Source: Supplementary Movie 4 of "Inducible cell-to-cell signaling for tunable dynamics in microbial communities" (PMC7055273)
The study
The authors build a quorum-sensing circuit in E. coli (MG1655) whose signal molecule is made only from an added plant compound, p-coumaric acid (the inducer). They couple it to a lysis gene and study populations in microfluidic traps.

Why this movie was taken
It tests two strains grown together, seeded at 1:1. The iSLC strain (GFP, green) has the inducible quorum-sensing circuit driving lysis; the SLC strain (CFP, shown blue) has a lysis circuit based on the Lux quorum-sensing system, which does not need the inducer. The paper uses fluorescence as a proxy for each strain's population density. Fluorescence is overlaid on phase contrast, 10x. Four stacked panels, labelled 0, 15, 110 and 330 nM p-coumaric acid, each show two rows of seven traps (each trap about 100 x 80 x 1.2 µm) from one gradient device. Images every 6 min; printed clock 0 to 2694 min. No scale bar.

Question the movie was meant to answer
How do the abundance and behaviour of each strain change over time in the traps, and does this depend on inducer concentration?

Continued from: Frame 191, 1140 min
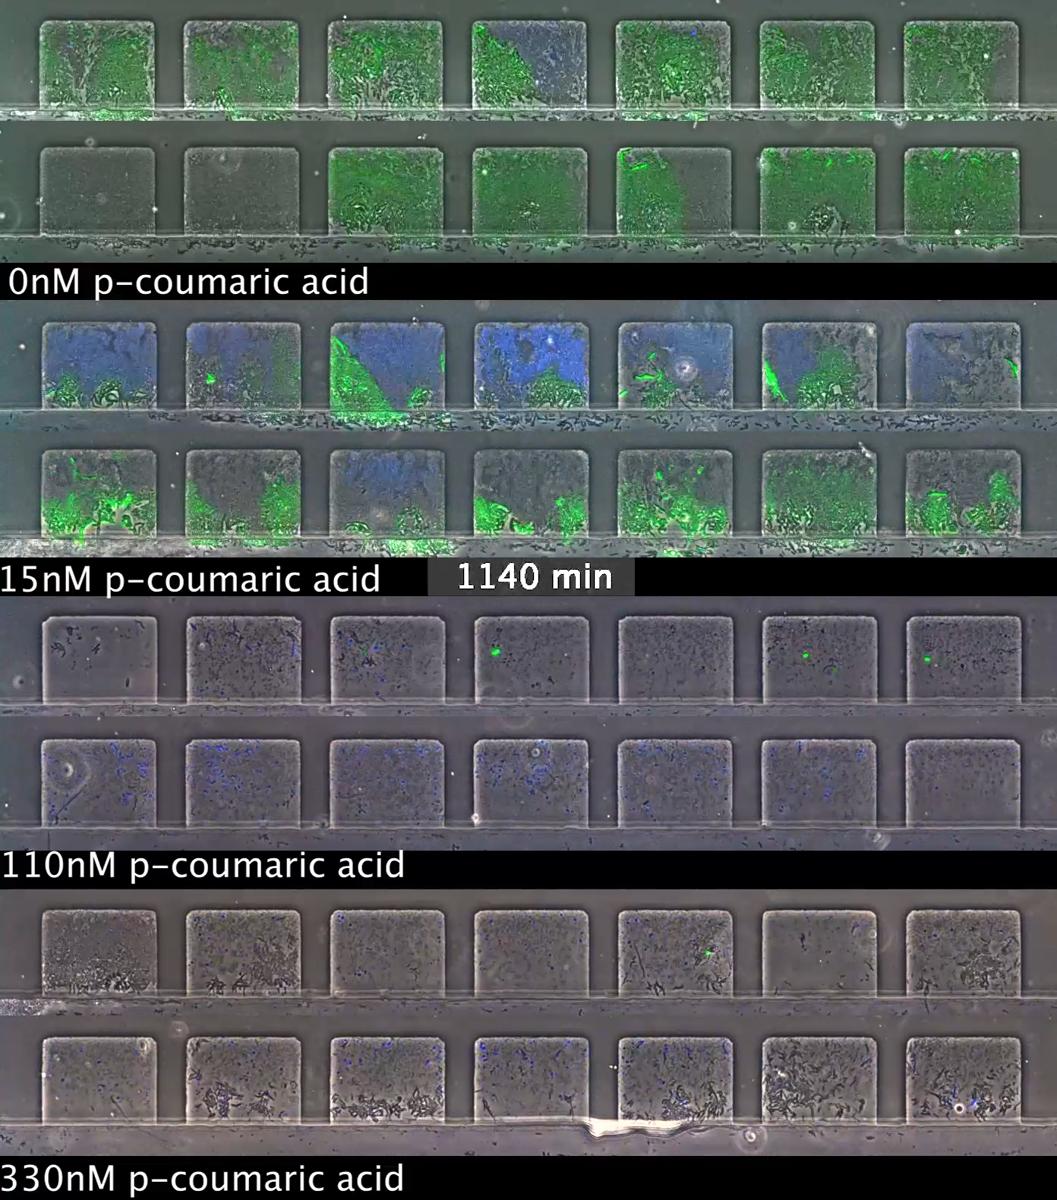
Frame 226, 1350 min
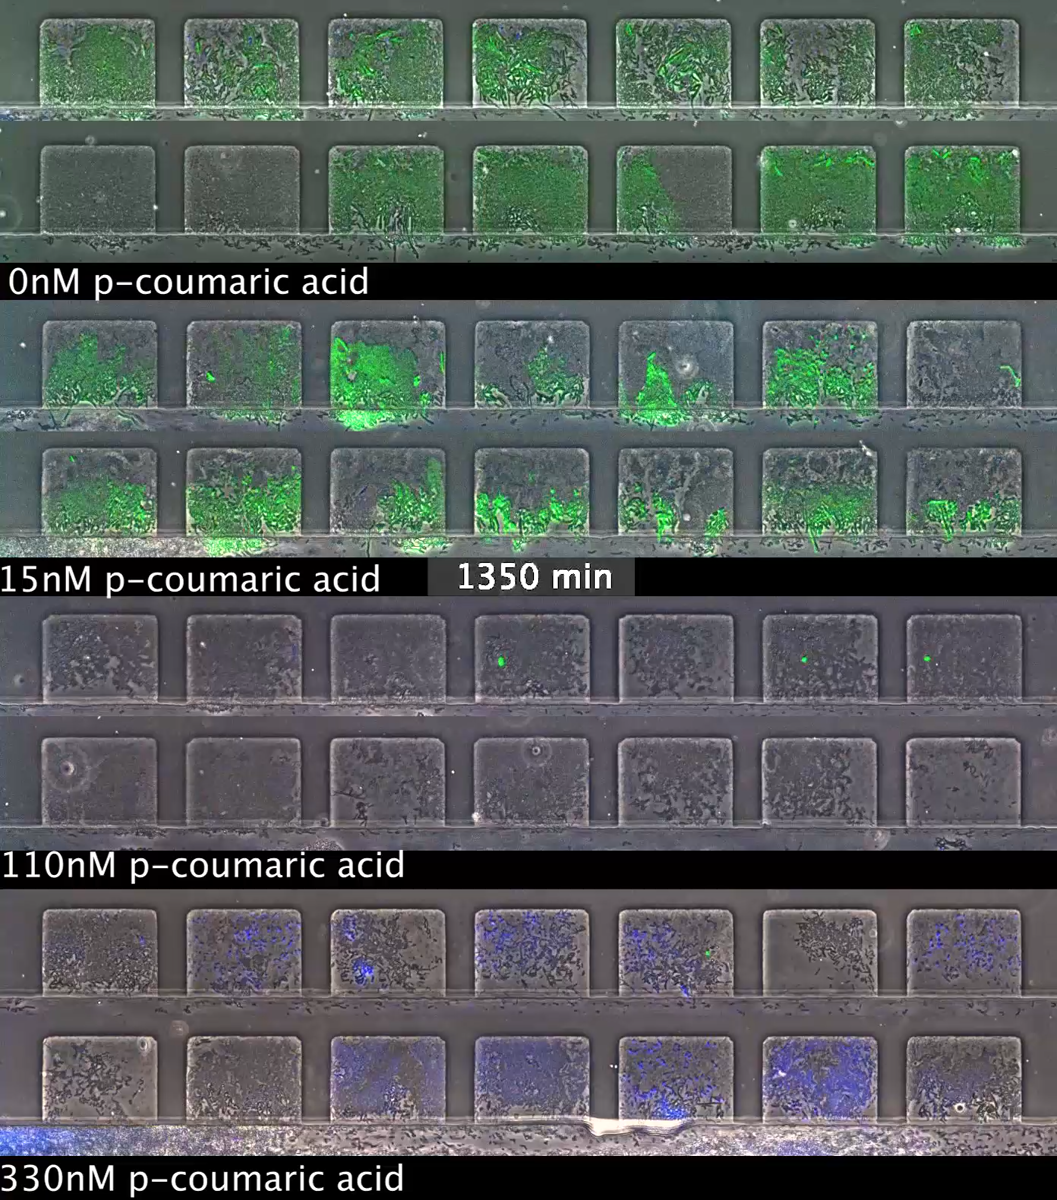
SLC has reached its next lysis round at 330 nM, about 270 min after the last. Survivors rebuild scattered clusters until one lower trap turns CFP-positive at about 1296 min and thins to bright cells and remnants. Several upper traps follow by 1338 min, and only then the first trap's own neighbours, by 1350 min, with part of the packed channel below. That order does not look like simple spread from the first trap; similar regrowth timing or signal shared along each row would fit. At 110 nM, SLC regrows from sparse clusters to fill many traps more evenly, without a comparable pulse.

At 15 nM, SLC lysis breaks up the upper-row CFP zones by 1176 min, as most lower traps fire, the last around 1212–1248 min. In the sharply bordered trap, iSLC first shrinks with the SLC crash, perhaps from its own lysis or loosened packing, then regrows from the mouth to fill most of it by 1350 min.

At 0 nM, iSLC spreads into the fired wedge. CFP patches in three upper traps around 1260–1272 min, then CFP along the channel at about 1296 min, accompany gaps across the upper row, consistent with lysis of intermixed SLC. The two GFP-poor traps remain inactive.

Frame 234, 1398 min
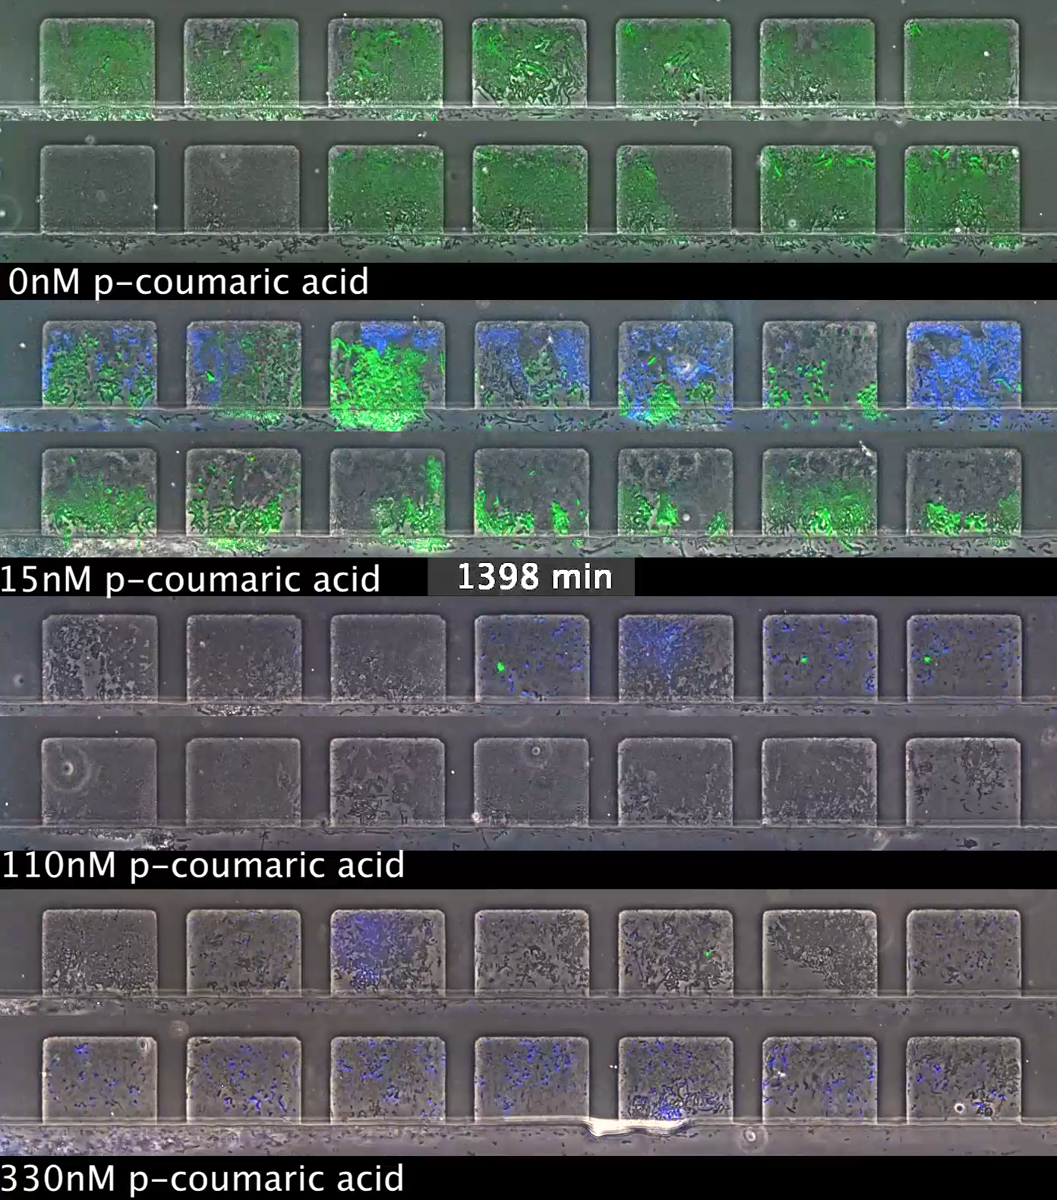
ISLC at 15 nM now gives its clearest sign of lysing itself. In one upper-row trap, its dense GFP-bright population has lost half its area by 1386 min and breaks into scattered clumps by 1398 min, while the first CFP-positive cells appear inside it only around 1392 min. An SLC burst within the trap is therefore an unlikely trigger, although neighbouring SLC activates from 1374 min and washout may remove loosened cells. In that row SLC starts another round, about 240 min after the last: two traps turn CFP-positive by 1374 min and most others by 1398 min, with CFP zones already fragmenting in the earliest.

At 330 nM, the SLC-packed lower channel turns CFP-positive along its length by 1368 min and has largely emptied by 1374 min, leaving scattered CFP-positive cells or remnants in the traps. Collective lysis, probably followed by flow clearing, explains that speed. One upper trap fires later.

At 110 nM, SLC fires in two upper traps by 1368 min, then a third, then by 1398 min the trap it bypassed, so local state matters alongside any shared signal. At 0 nM, iSLC closes the upper-row gaps, apparently unrestrained without inducer.

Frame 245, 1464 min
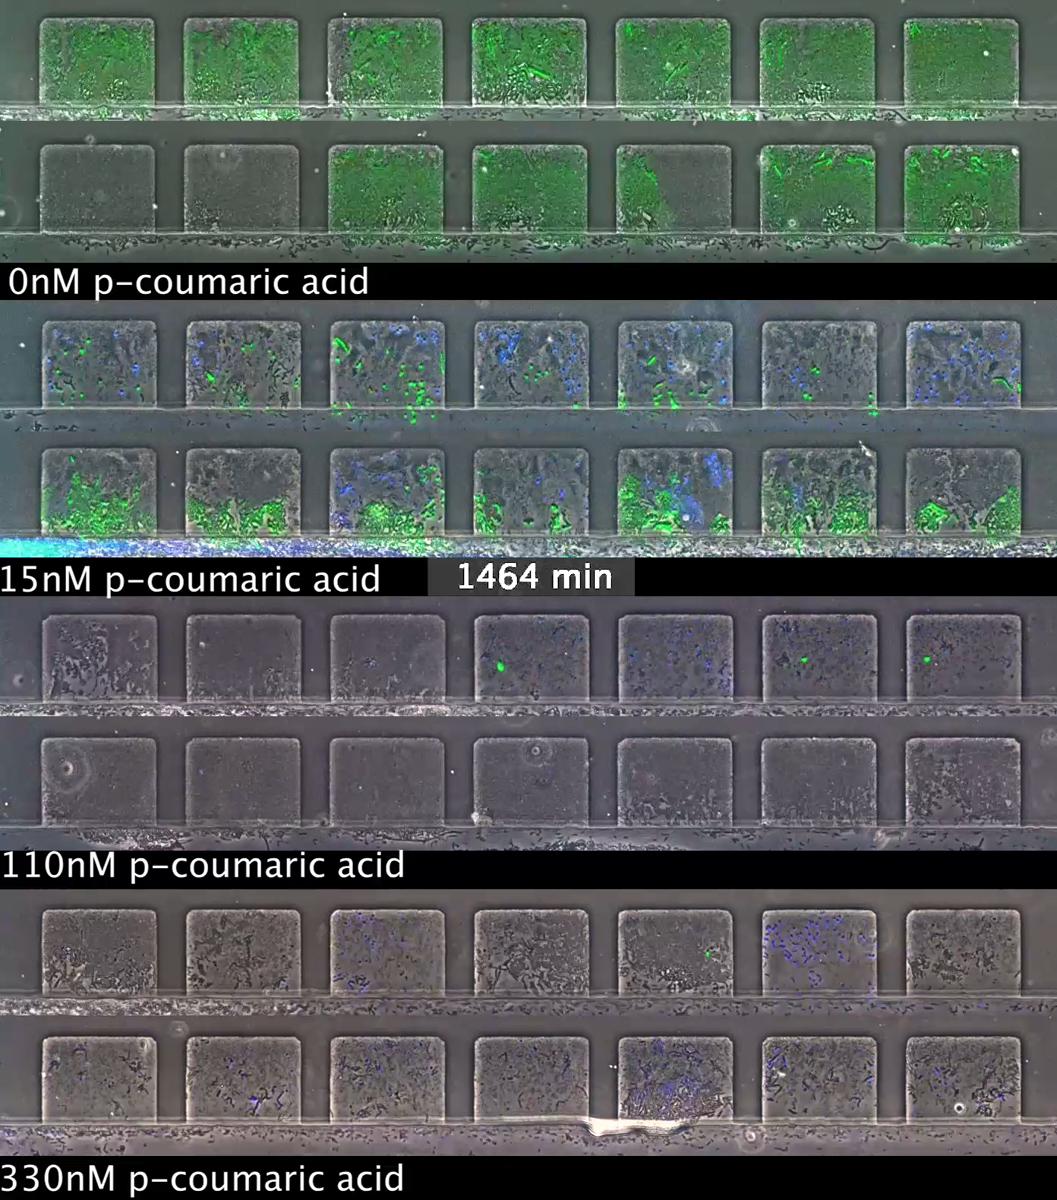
Both strains at 15 nM have now crashed in the same row, and iSLC's largest population goes with them. In the upper row the SLC-rich channel is CFP-positive at 1410 min and largely empty by 1422 min, while SLC in the traps breaks into remnants. The trap that iSLC had filled loosens from about 1398–1410 min, before the channel clears: gaps open throughout its interior, and only scattered GFP-bright cells remain by 1464 min. Gaps opening away from the SLC border suggest iSLC self-lysis once its own signal built up, and their early start argues against the cleared channel as the trigger, although signal from SLC already active at the border, loosened packing and washout could add to it.

In the lower row SLC fires separately. Two traps are strongly CFP-positive at 1428 min and thinned by 1452 min, then neighbours begin by 1464 min, when the channel also lights up. Much iSLC near the mouths persists.

At 110 and 330 nM, SLC finishes single-trap pulses, with another 330 nM trap firing around 1440 min. At 0 nM, iSLC stays dense, consistent with no inducible lysis.

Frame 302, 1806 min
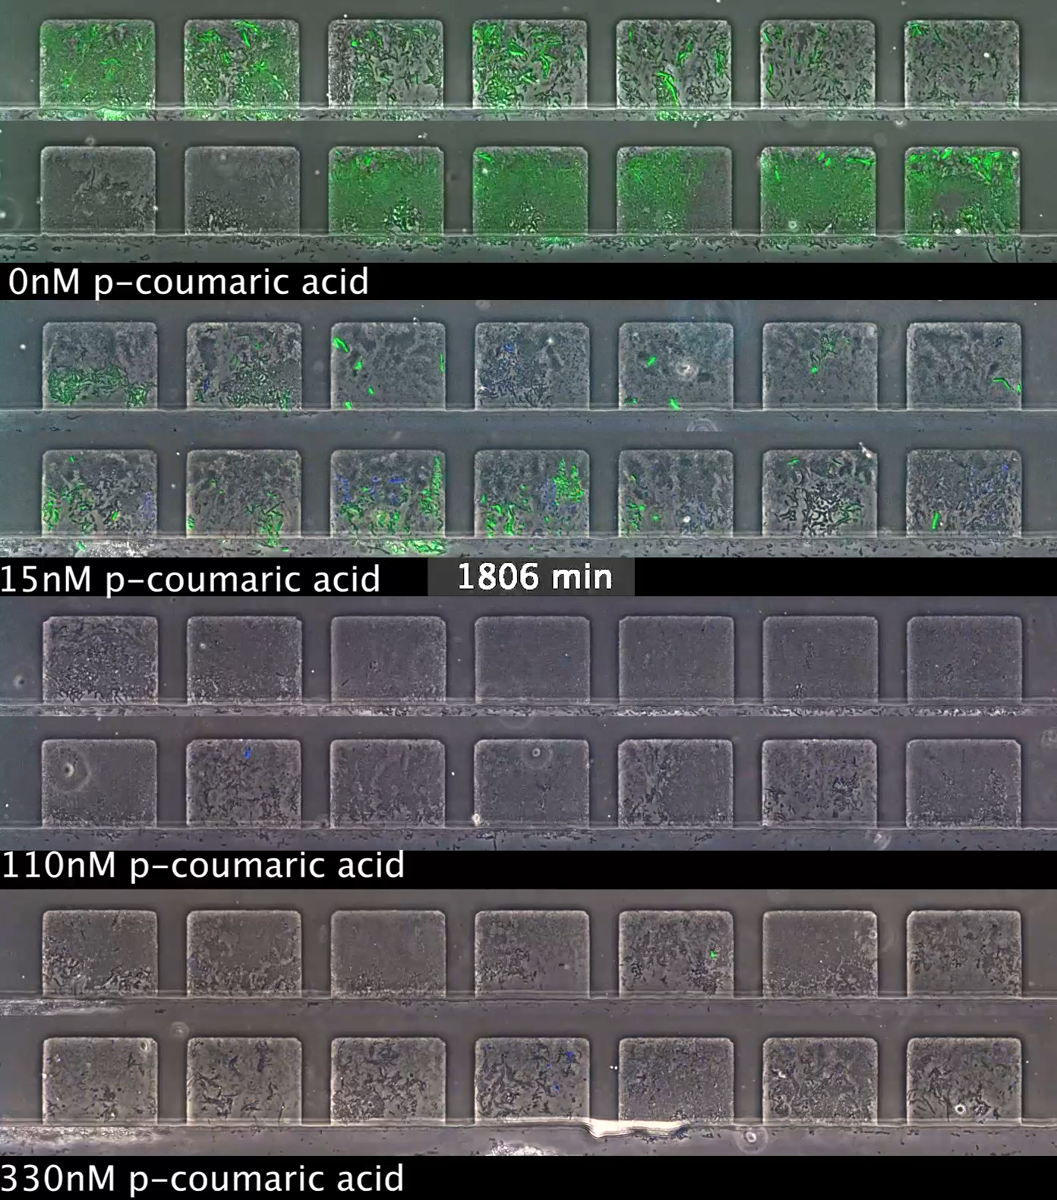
SLC finally fires in both GFP-poor 0 nM traps, so I was wrong to favour non-lysing cells: one turns CFP-positive from 1614 min and its neighbour from 1650 min, and each then opens into sparse dark clusters. A GFP-poor wedge in the same row fires at 1518 min, and iSLC refills part of it.

Without inducer, iSLC is not secure either. Upper-row gaps appear around 1512 min, close, then return from about 1734 min; by 1806 min dense iSLC has broken into scattered, often long cells in most of those traps. The first opening coincides with CFP in the channel, but the second starts some 30 min before channel CFP at 1764 min, so visible SLC activation did not trigger it. Intermixed SLC that I cannot see remains possible, as does leaky iSLC lysis: the study's movie legends report leaky low-level expression of the inducible circuit without inducer.

At 15 nM, iSLC rebuilds to a peak near 1692 min, then crashes as SLC fires around 1752 min. At 110 nM, five lower traps pulse at 1494–1512 min and two again around 1710 min; the last GFP-bright cells disappear between them. At 330 nM, upper traps fire separately by 1578 min, whereas the lower row and its channel light up together between 1656 and 1668 min, so synchrony holds within that row but not between rows.

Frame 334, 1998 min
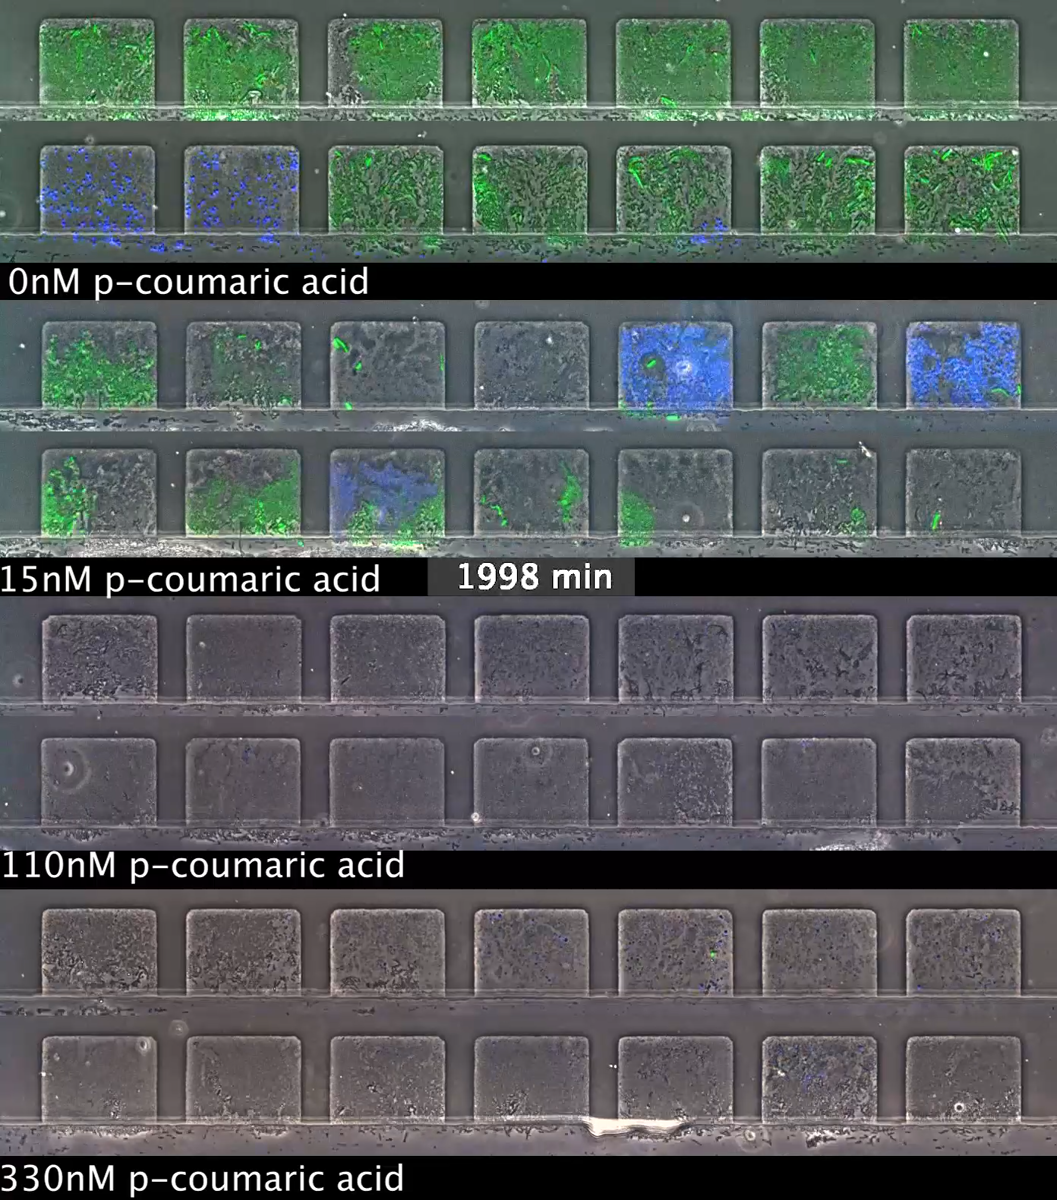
SLC has refired in both GFP-poor 0 nM traps, about 305–350 min after their previous pulses: they are CFP-positive by 1968 min and reduced to scattered bright cells by 1998 min. These traps now cycle in near step. The SLC wedge in the same row fired separately, around 1878 min. Dense iSLC in that row opens into gaps, starting in its far traps by about 1944 min, before the GFP-poor traps light up and with little CFP among the cells. That weakens intermixed SLC and a signal burst from those two traps as the trigger and makes leaky lysis more plausible, though it is not shown. Upper-row iSLC has meanwhile refilled.

At 15 nM, iSLC regrows from survivors, in one upper trap from a small deep cluster to nearly the whole trap. SLC dominates its two neighbours, which fire by 1998 min, their first strong pulse for about 600 min.

At high inducer, SLC activation moves among adjacent traps. At 110 nM it starts at the row end at 1824 min and reaches four traps by 1866 min, though the fourth lights before the fifth; at 330 nM one trap fires at 1860 min and four more by 1902 min. Shared signal or staggered growth could explain this. Lysis thins them within about an hour, and iSLC does not recover.

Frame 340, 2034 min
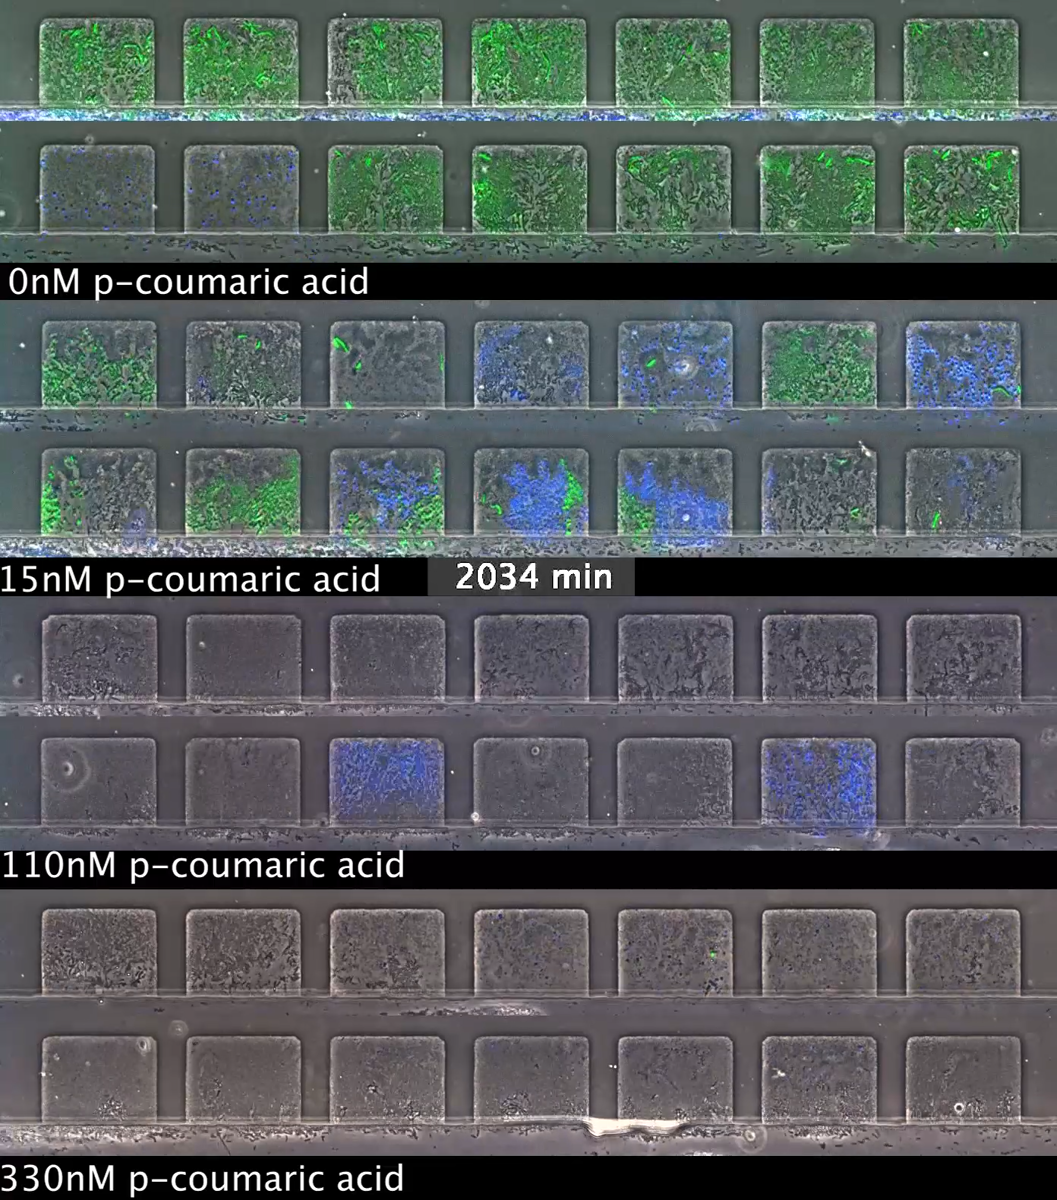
SLC at 15 nM is passing activation along a row. In the lower row, the third trap peaks in CFP by about 2010 min and is fragmenting by 2022 min. The fourth switches on around 2016 min, the fifth around 2022 min, and the edge of the sixth by 2028–2034 min. A shared diffusing signal could carry this order, though staggered regrowth would also fit. Upstairs, one packed dark trap turns CFP-positive as gaps open. Two iSLC-rich traps also loosen without internal CFP, consistent with self-lysis or cross-activation.

At 110 nM, two separated lower traps fire while those between stay dark, so local state still matters.

At 0 nM, gaps spread through upper-row iSLC from about 2004 min, and the channel beside it becomes CFP-positive from about 2022 min, the fourth time the two have come together. The channel is still packed when gaps appear, so lost packing is an unlikely trigger. The gaps also precede visible CFP, so SLC signal would have to act before it shows; leaky self-lysis fits as well, and neither is proven. At 330 nM, only sparse regrowth is visible.

